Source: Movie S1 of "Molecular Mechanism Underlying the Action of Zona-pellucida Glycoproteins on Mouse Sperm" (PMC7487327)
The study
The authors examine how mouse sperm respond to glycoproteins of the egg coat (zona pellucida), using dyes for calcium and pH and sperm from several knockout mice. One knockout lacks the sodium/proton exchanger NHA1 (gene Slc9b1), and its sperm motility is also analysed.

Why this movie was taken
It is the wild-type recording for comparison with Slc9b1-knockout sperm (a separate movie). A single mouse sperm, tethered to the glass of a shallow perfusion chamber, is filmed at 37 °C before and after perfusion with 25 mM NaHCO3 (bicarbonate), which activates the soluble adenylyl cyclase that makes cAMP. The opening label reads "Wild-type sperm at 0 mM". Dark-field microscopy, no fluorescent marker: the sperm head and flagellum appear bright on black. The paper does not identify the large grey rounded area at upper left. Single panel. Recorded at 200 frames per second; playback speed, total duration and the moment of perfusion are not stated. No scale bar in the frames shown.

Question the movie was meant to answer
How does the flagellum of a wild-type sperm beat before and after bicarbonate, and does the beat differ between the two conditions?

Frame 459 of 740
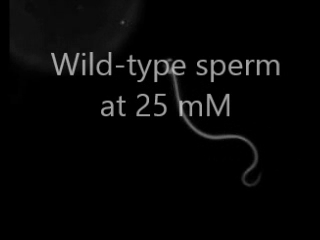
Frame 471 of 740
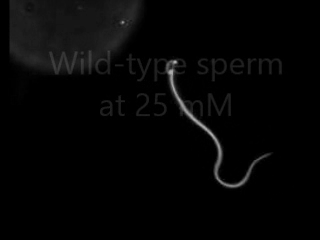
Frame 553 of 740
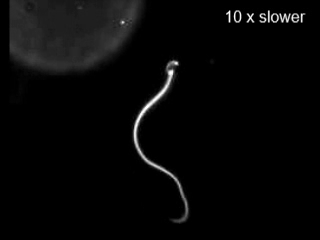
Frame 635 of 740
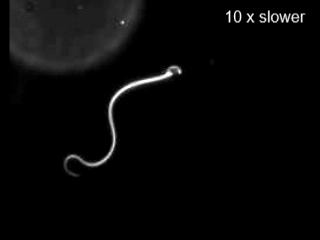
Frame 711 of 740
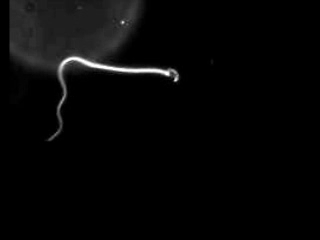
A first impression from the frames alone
Short ripples appear in the distal tail at one phase of the fast beat. Frames: when the proximal tail is nearly straight and the main bend crosses mid-tail, the thin tail beyond it carries two or three small alternating bends, much shorter than the main wave. They are absent in the smooth opposite phase (635, 702, 739) and in sampled basal frames with a comparable distal arc (222, 223, 314). Inference: possibilities are drag-induced buckling of a thin elastic tail, a dynein-driven higher-frequency mode, or a helical out-of-plane distal tail seen in projection. Each predicts different motion: buckles should grow in place under compression, a driven mode should travel tipward, and a helix should change focus along the tail.

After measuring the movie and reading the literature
Short travelling ripples in one bicarbonate-stimulated sperm tail
After bicarbonate, the far half of one mouse sperm's tail briefly shows extra short bends in most beats (14 episodes in about 15 beats), moving toward the tip; none were found in the same cell before bicarbonate, and the cause is untested.

What cannot be tested comes first. There is one wild-type cell, one knockout cell, no depth, no faster filming and no change of viscosity or frequency without bicarbonate. Cause and mechanism are therefore open.

What is seen is clear. A sperm tail normally carries a smooth main bend toward its tip. After bicarbonate, this cell's thin far half briefly carries two or three extra short bends beyond it. Of 133 stimulated frames 24 have at least three curvature reversals there; of 112 frames before bicarbonate none does, at any of nine settings. The 24 frames form 14 episodes in about 15 beats, at a preferred phase (14 episodes, R=0.76, p=2.8e-4). At a matched main-bend position the counts are 17/44 and 0/36. The ripples are visible in raw images.

The reader offered three mechanisms. The motion decides part of the question: the pattern travels tipward in 24 of 26 neighbouring pairs, and in all 7 pairs with ripples in both frames, while standing still fits worse in 26 of 26; two pairs fit headward motion. Speed is close to the main wave's. Growth in place is therefore unlikely.

Buckling as such is not excluded. In a crude drag calculation the ripple region is mostly under tension (compressed in 4/24 ripple frames), but the tail just proximal is compressed in 19/24, as in most frames, and before 7 of 14 episodes. In the stimulated knockout it is compressed before 9 of 9. A buckle carried tipward, a passive elastic wave and a dynein-driven wave all fit. A helix seen in projection is disfavoured by unchanged tail length and width, but brightness varies slightly more in ripple frames.

The knockout counts against a simple bicarbonate story. Its cell shows ripples in 17/133 stimulated and 8/112 unstimulated frames, at 11.5 Hz. Part may be defocus, twist or the static kink.

The paper plots faster distal beating for the knockout (Fig. 4B) and does not describe the wild-type ripple in the passages read. The nearest known result is the SpermQ paper, where a basal wild-type mouse sperm had a secondary 23 Hz peak near the tip. What remains new is the bend train itself, its phase and its travel, in one cell. The observation is confirmed; its novelty is modest.

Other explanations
1. Buckling. Strictly growing in place is disfavoured (0.05): static fit loses 26/26. Buckles that start more proximally and are then carried tipward remain open (0.2). For: the 60-90 px region is compressed in 19/24 ripple frames (also 94/108 others), just before clusters in 7/14 WT cases and 9/9 KO 25 mM cases; in KO 25 mM, ripple strength rises with earlier compression (rho -0.44) and in WT 0 mM curvature ripple strength also correlates with it (-0.26). Against: at 90-130 px, ripple frames are under tension (+16 pN; compressed 4/24, or 3-5/24 over three drag ratios) while other frames are near zero (54/108 compressed); KO 0 mM is compressed at 60-90 px in 1/8 ripple frames and 0/3 pre-cluster. All forces assume planar motion and no wall.
2. Helix or twist in projection (0.2 for WT). Against: length 174.3 versus 174.6 px, p=0.48, where I estimate about 2 px shortening for a circular helix; width 3.0 versus 3.5 px. For: brightness variation 0.022 versus 0.018 and width variation marginally higher, 0.34 versus 0.33 px; mouse sperm have travelling z-waves (PMC6023239). Stronger for the KO: width variation 1.1-1.2 px, and KO 0 mM ripple frames shorter, p=0.03.
3. Just a faster beat: untested. KO ripples at 11.5 Hz count against it, with genotype and focus confounded.
4. Tracing artefact (<0.03): visible in raw frames, same tracer gives 0/112 basally.

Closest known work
Nearest: PMC6357160 (SpermQ; passages opened). Tethered WT mouse sperm, same 200 fps, 16x dark-field setup: 11 Hz along the whole tail and a secondary 23 Hz peak close to the tip, the same frequencies also seen in z. Same: extra faster content near the tip. Left as new: the visible short bend train, its phase, its tipward speed, and its before-after difference in one cell.
PMC5680276 (passages opened): human sperm, travelling second harmonic, buckling discussed as a rival; analysed at 15 and 25 um, no short ripple.
PMC6679001 (passages opened): bicarbonate raises WT mouse frequency from 11 to 22 Hz and distal asymmetry near 60 um; no ripple in passages read.
PMC6023239 (passages opened): travelling z-excursions in mouse sperm, supports the 3D rival.
PMC8159377 (passages opened): tethered mouse sperm mechanics; keyword searches showed no body-text ripple or buckling.
PMC10063217 and PMC4354980: abstracts only.

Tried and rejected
Harmonic decomposition did not isolate the ripple. High-pass curvature strength is also raised by sharp main bends and gave inconsistent tension correlations: -0.25 WT 0 mM, +0.15 WT 25 mM, -0.06 KO 0 mM, -0.20 KO 25 mM. The first shift search (+-22 px) could not see the headward alias and was replaced by a wider one. The earlier argument that tension rules out buckling was dropped after testing the 60-90 px region. The general claim that the main bend splits was reduced to one sequence. The KO 25 mM spot fixed near 91 px is a static kink and can enter the KO counts. KO 0 mM clusters are too few for phase-locking (n=4, p=0.08); KO 25 mM n=10, p=0.015.

